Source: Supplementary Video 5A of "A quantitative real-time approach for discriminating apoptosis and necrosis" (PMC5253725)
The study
The authors build a live-cell reporter line to tell forms of cell death apart in single cells. Human U251 cells (called neuroblastoma in the paper) stably express two probes: a soluble FRET caspase sensor, ECFP-DEVD-EYFP, and Mito-DsRed, an insoluble red protein targeted to mitochondria. Caspase cleavage of the DEVD linker ends FRET, raising ECFP relative to EYFP.

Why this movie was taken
It appears to be one of the additional examples for selected drugs, filmed by confocal microscopy. The file's caption and the text do not name the drug or dose, so the treatment is unsure. A single field is shown as a merge: ECFP/EYFP appears blue-green, Mito-DsRed red, apparently over a grey transmitted-light image. The printed clock runs from 0:00:00 to 16:59:59 (about 17 h). The paper gives 15 min intervals for its other confocal series, but not explicitly for this one. Scale bar 50 µm.

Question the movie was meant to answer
What happens to the caspase sensor signal, the mitochondrial red signal and the shape of each cell over time, and does this differ between cells?

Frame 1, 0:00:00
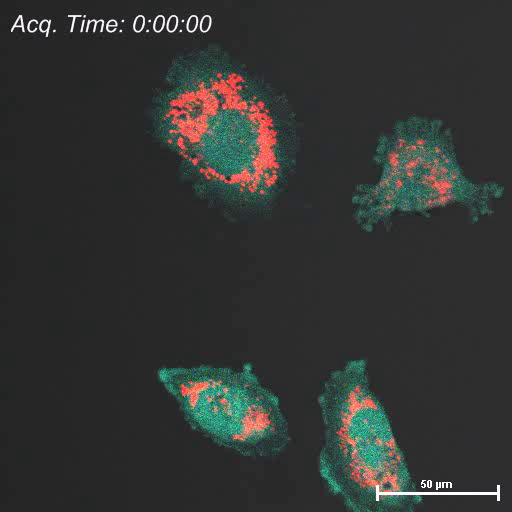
Four U251 cells, each carrying two reporters, begin the movie alive by every sign available here. The soluble ECFP-DEVD-EYFP sensor fills cytoplasm and nucleus, so its retention reports an intact plasma membrane. While the linker is whole, excited ECFP passes energy to EYFP. Executioner caspases such as caspase-3 and -7 cut DEVD, separating the pair and raising ECFP relative to EYFP. Mito-DsRed is held in the mitochondria and should remain even if the membrane ruptures and the soluble probe escapes. Apoptosis should therefore appear as a ratio shift in a cell that still holds its sensor, whereas primary necrosis should appear as sensor loss without that shift, leaving the mitochondrial signal behind.

At this point all four cells retain the sensor and remain spread, with ruffled or lobed margins that suggest active actin at the edge. None shows an obvious shift toward ECFP, though a merge cannot give a true ratio. Mitochondria surround the nucleus in the large upper cell as mostly separate grains, and gather at both sides of the nucleus in the lower-left cell. The grains could mean fragmentation, from drug stress or this cell's normal state; bright signal and limited resolution could exaggerate it. The cells also differ in Mito-DsRed level, probably through variable expression, so each must serve as its own baseline.

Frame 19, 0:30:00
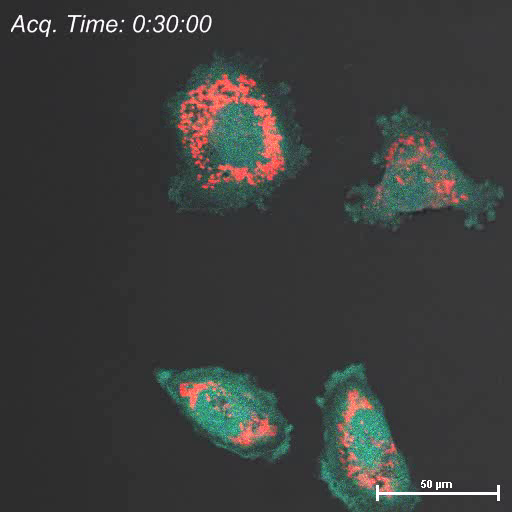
All four cells are still alive half an hour in, and they spend this interval remodelling their edges and moving organelles rather than dying. Each keeps its soluble sensor in nucleus and cytoplasm, so the membranes are holding, and none shows a clear shift toward ECFP that would suggest DEVD cleavage.

The large upper cell draws in part of its upper margin while spreading a thin sheet below, and the triangular cell reshapes the lobes at its corners. Such paired protrusion and retraction probably reflects actin turnover and adhesion remodelling, which need ATP. Small rounded lobes could also be early blebs, but neither cell has rounded up or shrunk.

In the upper cell, mitochondria spread into a more even ring around the nucleus, probably carried along microtubules as the cell changes shape. Some grains now lie in short chains, which weakens the case for complete fragmentation, although a small focus change could produce the same look. The two lower cells change little beyond their edges.

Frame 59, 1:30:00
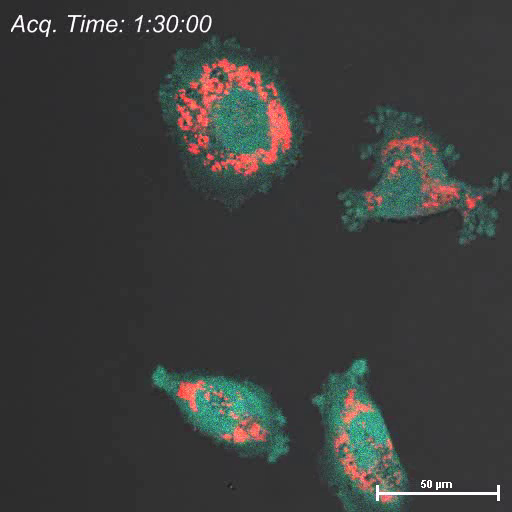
All four cells still hold their sensor, and the triangular cell is reaching outward rather than failing: its footprint grows by about 15% in this hour. Its arms lengthen and mitochondria move out with them, so that a cluster now sits well inside the arm pointing away from the large cell. The flanks between the arms become hollow, as expected when actomyosin tension pulls on cortex held between a few anchored points. Bead-like clusters tip the arms; they could be blebs, ruffles or remnants of withdrawn edge, and a still image cannot separate these. The lower two cells lose a little thin margin and keep knobs at their ends. Caspase-cleaved ROCK1 can drive blebbing in apoptosis, but without a clear shift toward ECFP there is no evidence for that route here.

In the upper cell, the mitochondria coarsen from fine grains into clumps and small rings, and a dark space near the upper nucleus, already present midway, enlarges. Because this space excludes the soluble sensor too, it is probably a vacuole with mitochondria packed around it. The smaller rings could be swollen or doughnut-shaped mitochondria, known from stressed cells elsewhere, or mitochondria around small vesicles.

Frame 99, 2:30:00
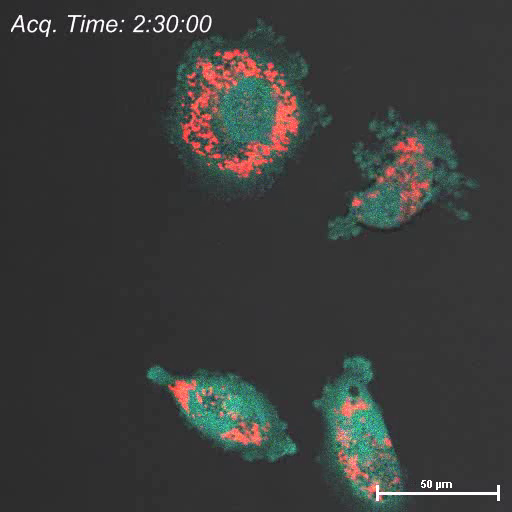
The triangular cell now loses its spread shape fastest. Between 2:00 and 2:30 it pulls in its right-hand arm, mitochondria included, and collapses into a compact, bent body with the nucleus toward one end and beaded lobes still around its edge. Adhesions on that side have probably released, letting actomyosin tension draw the arm in. This could still be ordinary tail retraction in a motile cell, because its sensor remains in nucleus and cytoplasm without a clear ECFP shift.

The large upper cell extends new lobes at its margin, so its cortex is still active. Its mitochondrial rings give way to grains and short chains, and its dark space is no longer distinct, so the earlier swelling or vacuole was either reversible or has left the focal plane.

The lower-right cell forms a sensor-free space about 4 µm wide below its enlarging upper knob, probably a vacuole. The lower-left cell changes little. All four membranes appear to hold.

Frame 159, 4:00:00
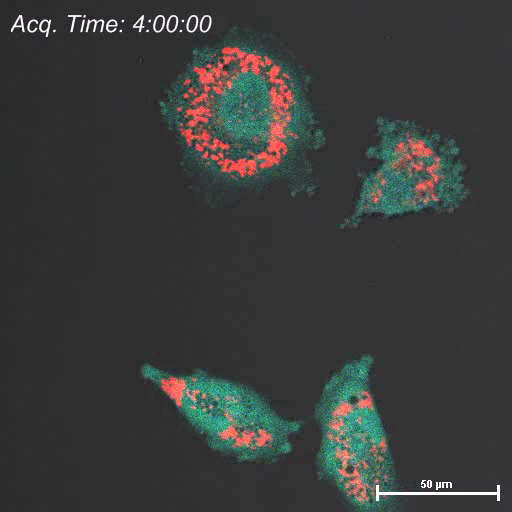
The triangular cell changes from a multi-armed to a front-and-tail shape while its footprint keeps shrinking, by roughly 14% over this interval. Its lobed side broadens, while the process on the nuclear side thins into a tail by 3:00–3:30 and is then mostly drawn in by 4:00. A lobed front with rear retraction fits a polarised cell with working actomyosin and ATP supply, although its nucleus advances only a few micrometres. Area lost at the rear is not regained at the front, so steady loss of adhesion is as good a reading as crawling.

The lower-right cell pulls its knob into a tapered tip. Its sensor-free space persists and a second opens among mitochondria near the opposite end, supporting vacuolation; swollen endosomes or macropinosomes are possible sources. The lower-left cell packs mitochondria more tightly into one neck and keeps small dark spaces near the nucleus.

In the upper cell, mitochondria become rounder, more separate grains, perhaps through fission or mild swelling, and a small dark space reappears beside them. All four cells retain sensor without a clear ECFP shift.

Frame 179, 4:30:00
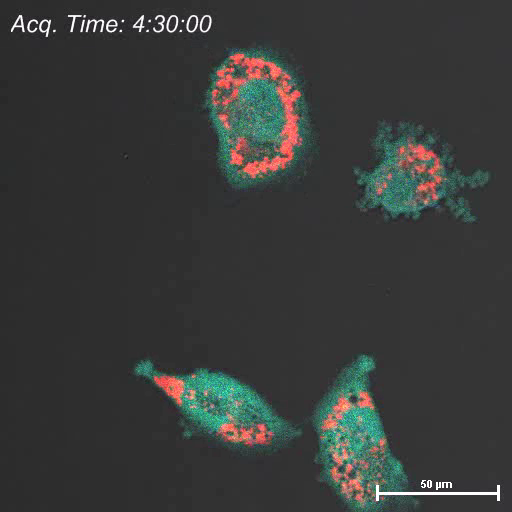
The large upper cell now pulls in most of its thin skirt, losing about a quarter to a third of its footprint and narrowing from roughly 65 to 45 µm across its short axis within half an hour. Its left side withdraws furthest and its lobed edge becomes smooth, so adhesions there have probably released while actomyosin tension draws the cortex inward. Mitochondria are crowded into a tighter, clumped ring around the nucleus, with dark pockets among them on the upper left, perhaps vacuoles. Apoptotic shrinkage could begin this way, but the sensor is retained without a convincing ECFP shift, and it grows brighter per area, as expected when the same cytosol is gathered into a smaller, thicker cell.

The triangular cell rounds up further: its tail disappears and its broad front narrows to beaded arms, probably retraction fibres carrying small blebs or remnants. Its area falls only slightly, because one beaded arm lengthens as the front goes. This weakens the reading of sustained, polarised crawling.

The lower-right cell gains more sensor-free spaces among its mitochondria while spreading a side lobe, and the lower-left cell forms similar small spaces in its lower mitochondrial cluster. Vacuolation is therefore spreading in cells that still hold their sensor.

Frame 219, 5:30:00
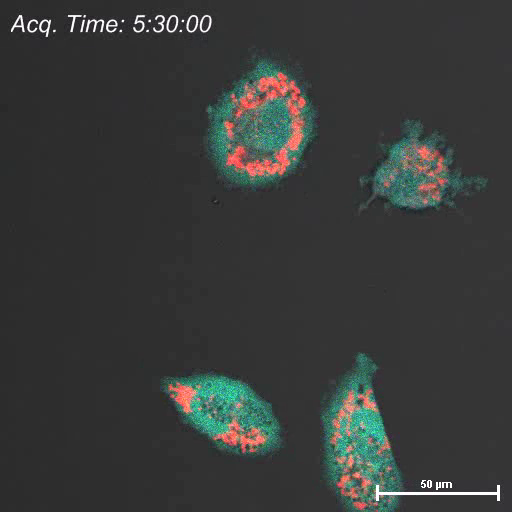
Retraction now reaches the lower-left cell, so all four cells are giving up spread area while still holding their sensor. That cell keeps pushing out lobes at both ends until about 5:00, then withdraws them within half an hour and shortens from roughly 75 to 60 µm. Its neighbour loses its side lobe and pulls that flank straight, as expected of actomyosin tension between remaining adhesions, and it keeps its vacuole-like spaces.

The large upper cell goes on shrinking, but slowly: about a tenth of its area over the hour, after the abrupt loss of its skirt. Its mitochondrial ring draws closer to the nucleus and leaves a broader sensor-filled rim outside it, especially on the left, so organelles are being pulled inward faster than the cell edge. Slow contraction without an ECFP shift does not separate apoptotic shrinkage from loss of adhesion.

The triangular cell looks most strained. It loses nearly a quarter of its area and many beaded lobes, leaving thin fibres probably still attached to the substrate. Its Mito-DsRed looks duller, which rounding out of focus could explain, but its sensor is as bright per area as before or brighter, so the membrane is probably intact and neither form of death is established.

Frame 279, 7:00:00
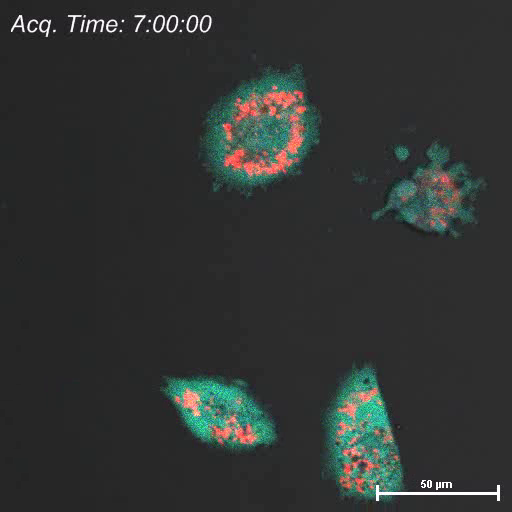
The triangular cell now moves from retraction to probable blebbing. Its body shifts about 10 µm away from its old attachments, stranding a sensor-filled scrap from a thin process by 6:30. By 7:00 a smooth lobe about 10 µm wide bulges from its trailing side, and a sensor-filled sphere of about 5 µm lies apart from the body. Cortical contraction could drive cytosol into such blebs, although the sphere may still be tethered out of plane. Its mitochondria lose crispness, as rounding out of focus or damage could cause. Its sensor persists, so the membrane still holds. Blebbing fits early apoptosis, but without a convincing ECFP shift caspase activity remains unproven.

The large upper cell stops shrinking: its area holds within a few per cent while a fringe of short protrusions forms around its smooth rim. The contraction therefore reached a stable, still active state instead of running on to collapse. The lower-right cell pulls in both ends while vacuole-like spaces persist, the most obvious ringed by mitochondria. Its neighbour makes and withdraws a lobe, and its mitochondrial cluster at one end loosens.

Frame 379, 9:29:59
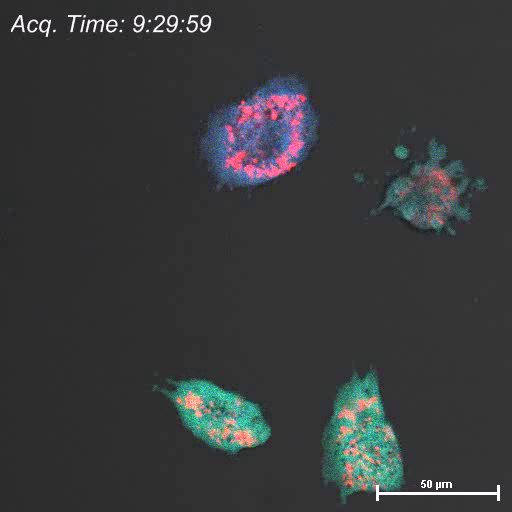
Executioner caspases now appear to switch on in both cells of the upper pair, at very different speeds. The large upper cell keeps the intact-linker balance through 8:30, then shifts clearly toward ECFP by 9:00 and further by 9:30; in the companion ratio movie of this field (Supplementary Video 5B) its ratio goes from about 0.9 to 1.6 and then 1.9. This speed fits the switch-like caspase activation known after mitochondrial outer-membrane permeabilisation, though that step is not seen. EYFP quenching by acidification could mimic the shift. Both compartments shift, but by 9:30 the nucleus holds less sensor than the cytoplasm around it, a reversal of its earlier state, perhaps because chromatin or the nuclear envelope changes. The membrane still holds the soluble probe and Mito-DsRed remains in clumps, so this is not primary necrosis. Its fringe starts smoothing by 8:30, and it has shrunk only by about a tenth, without obvious blebs.

The triangular cell begins a slower shift: its ratio edges up at 9:00 and reaches about 1.2 by 9:30, while its detached sphere keeps its balance and so serves as an internal control. Its lobes stay almost fixed for hours, unlike active blebs, so most of its collapse came before detectable cleavage.

The lower-right cell loses its largest vacuole-like space and gains many small ones, while the lower-left withdraws from one tip, leaving thin fibres. Both retain uncleaved-looking sensor.

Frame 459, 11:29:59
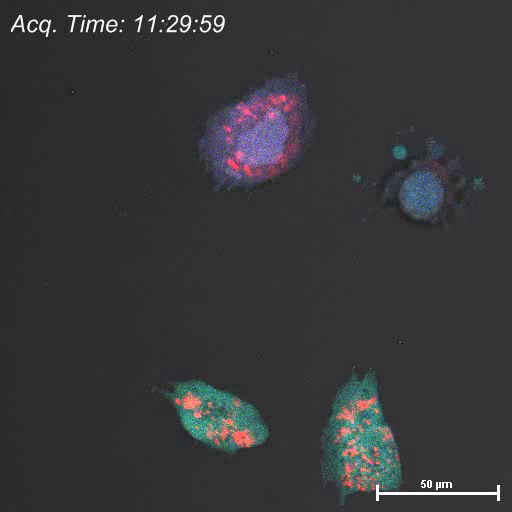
The triangular cell dies in this interval, probably by apoptosis ending in secondary necrosis. Its slow shift toward ECFP continues to 10:30; by 11:00 its cytoplasm has largely emptied of probe, implying membrane rupture, while a compartment where the nucleus lay brightens and keeps it. That compartment swells from about 14 to 17 µm by 11:30, suggesting water entry rather than apoptotic condensation, though a large bleb could look similar. Its Mito-DsRed almost disappears from the image at the same time, perhaps pushed out of the focal plane. The separate sphere still has near-intact balance at 10:30, so it probably sealed off before caspases acted, and drifts only modestly toward ECFP afterwards.

The large upper cell appears to follow. Its nucleus stays sensor-poor until 10:30, fills with shifted sensor at 11:00 and outshines a dimming cytoplasm by 11:30. Caspases are known to loosen the nuclear envelope by cleaving pore and lamina proteins [PMC7184752], which could let fragments in; binding inside could also hold them. Its mitochondrial grains fade by 11:30 as a Mito-DsRed haze spreads into cytoplasm and nucleus, as release from mitochondria would produce.

Both lower cells keep their shape and a mostly uncleaved balance. Their sensor dims by roughly a third in the last hour, which could be early leakage, although the detached sphere dims too, so excitation or focus may contribute.

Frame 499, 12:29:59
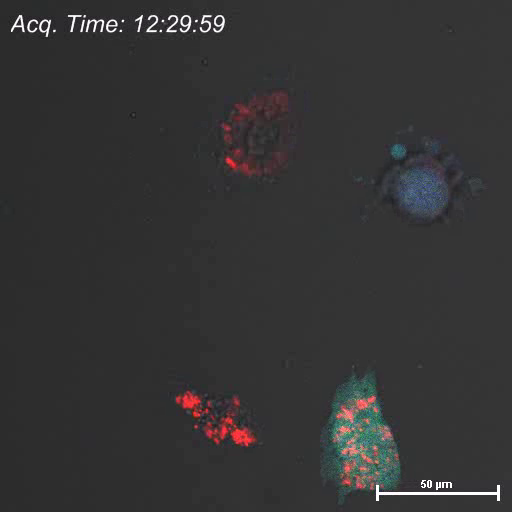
The two reporters now separate two routes to membrane rupture. The lower-left cell loses all visible sensor from cytoplasm and nucleus between 11:30 and 12:00, with no clear ECFP shift beforehand, while its Mito-DsRed clusters stay in place. This fits primary necrosis: the membrane fails and the soluble probe escapes, but mitochondria remain in the corpse. A brief caspase phase between frames is possible, but the large upper cell held shifted sensor for about three hours.

That upper cell completes secondary necrosis. Its nucleus rounds up by 12:00, still brighter than the cytoplasm in both sensor and diffuse Mito-DsRed, then nucleus and cytoplasm both empty by 12:30, which argues against my idea of fragments tightly bound in the nucleus. The diffuse Mito-DsRed haze goes with them, leaving a dim mitochondrial ring, so some of that protein had probably become soluble.

The triangular cell's retained compartment swells to roughly 19 µm and dims at an almost steady, already shifted balance. Dilution by incoming water could explain most of that dimming up to 12:00, with slow leakage adding to it. The lower-right cell alone keeps its shape and uncleaved-looking sensor, but it holds only about 60% of the signal it had at 11:00, so its membrane may already be leaking.

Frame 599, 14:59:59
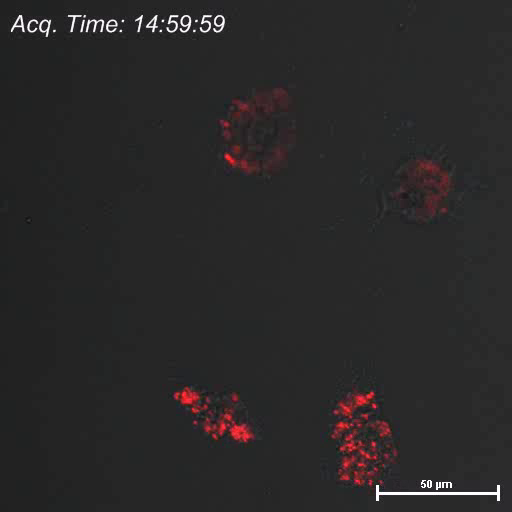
The lower-right cell, the last survivor, now dies by what looks like primary necrosis. It loses its remaining sensor from nucleus and cytoplasm between 12:30 and 13:00 with no clear ECFP shift beforehand, while its Mito-DsRed grains hold their positions. Membrane rupture would release the soluble probe in this way, although a caspase phase shorter than the sampling cannot be excluded. Its long vacuolation with little rounding fits a non-apoptotic decline, but does not identify the pathway.

The triangular cell finishes secondary necrosis. Its separate sphere empties by 13:00, or detaches, and the ECFP-shifted compartment follows by 13:30. As the compartment collapses, a dim Mito-DsRed signal returns, mainly on the side where mitochondria lay before the swelling, and a dark textured patch without Mito-DsRed remains near the compartment's first position. Those mitochondria had therefore probably been displaced or out of focus rather than lost, and a swollen nucleus that then collapsed fits best, although a ballooned bleb over the body remains possible.

From 13:30 all four corpses stay nearly unchanged. Both apoptotic-looking cells keep mostly dim Mito-DsRed and both necrotic-looking cells bright grains, perhaps reflecting mitochondrial damage as well as expression level.

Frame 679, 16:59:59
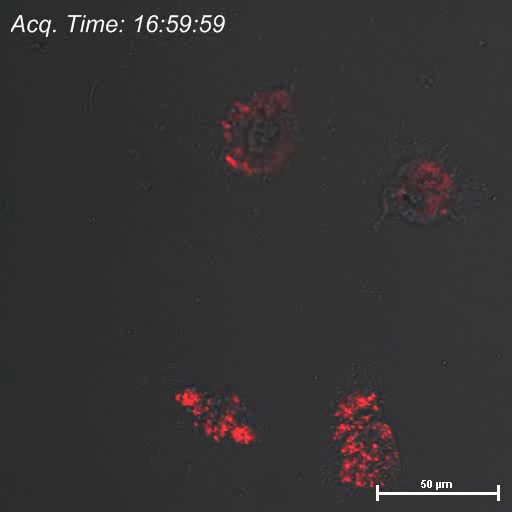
All four cells are now inert corpses: no sensor signal returns in any of them between 15:00 and 17:00, and none moves or reshapes itself. The Mito-DsRed clusters of the two lower cells keep almost the same pattern four to five hours after their sensor vanished, as expected of an insoluble protein held in mitochondrial remnants with no transport left to move them. The corpses also stay attached. Thin fibres still radiate from the triangular cell and from one end of the lower-right cell, probably retraction fibres left by earlier withdrawal.

The two apoptotic-looking corpses also keep a stable Mito-DsRed pattern, dim and hazy apart from a few brighter bodies in the large cell. Neither their brightness nor their texture changes much, so whatever mitochondrial protein was going to leave had left by the time the membranes failed. Overall, two cells showed an ECFP shift before rupture and two did not, so cells in one field probably died by different routes.

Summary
The sensor reports two things: a shift toward ECFP indicates DEVD cleavage, and its disappearance indicates membrane rupture. Mito-DsRed marks what stays behind. All four U251 cells began spread, with uncleaved-looking sensor. They remodelled their edges for the first hours, and the triangular cell spread until about 1:30, then contracted; by 5:30 all four were shrinking, probably through actomyosin tension and lost adhesion. None regained its starting area. Both lower cells accumulated vacuole-like spaces.

The large upper cell shifted toward ECFP between 8:30 and 9:00, held shifted sensor for about three hours, and emptied by 12:30. The triangular cell, already compact, shifted slowly from about 9:00–9:30; its cytoplasm emptied by 11:00, and a swelling compartment, probably the nucleus, kept sensor until between 13:00 and 13:30. Both fit apoptosis followed by secondary necrosis. The lower-left cell lost its sensor between 11:30 and 12:00 and the lower-right between 12:30 and 13:00, after some dimming but without a clear prior shift, as in primary necrosis. From 13:30 to 17:00 only largely static corpses remained, with mitochondrial signal in place.

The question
The movie answers this largely. Responses clearly differ: the companion ratio movie of the same field (Supplementary Video 5B) takes the large cell from about 0.9 to 1.9 and the triangular cell to about 1.7, while both lower cells only creep from about 0.85 to just under 1.0 before losing sensor. By 16:59:59 all have lost sensor but kept Mito-DsRed, dimmer in the shifted pair. Shape separates them poorly: all four contracted hours before rupture, the triangular cell collapsed and blebbed before its shift, and the large cell shrank only about a tenth around its shift. The necrotic calls remain probable because images 30 minutes apart could miss brief caspase activity, and the drug and an untreated control are not identified.

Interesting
First, the triangular cell's separate sphere kept near-intact sensor balance at 10:30 while its body was clearly shifted, and drifted only modestly later. It probably sealed off before caspases acted, leaving most active enzyme behind (moderate confidence). Photobleaching a fragment and watching for recovery, with membrane dye and z-stacks, would test continuity.

Second, both cells that lost sensor without a shift had accumulated vacuole-like spaces, yet the large upper cell also showed dark spaces. Vacuolation may mark a non-apoptotic decline or only general stress (low confidence). Dextran uptake, LAMP1 or ER markers, and inhibitors of macropinocytosis or necroptosis could identify their source and role.

Third, in the large cell the nucleus became sensor-poor after the caspase shift, filled abruptly at 11:00 and then kept sensor as the cytoplasm dimmed, together with diffuse Mito-DsRed. The triangular cell's nuclear region filled at the same hour, and the retained compartment swelled from about 14 to 19 µm. The nuclear barrier may therefore open before rupture is complete, with the swollen nucleus emptying last (moderate for the sequence, low for mechanism). Caspase cleavage of nuclear pore and lamina proteins is a known way to loosen it [PMC7184752]. A DNA dye, lamin marker and propidium iodide, imaged every minute, would test this.

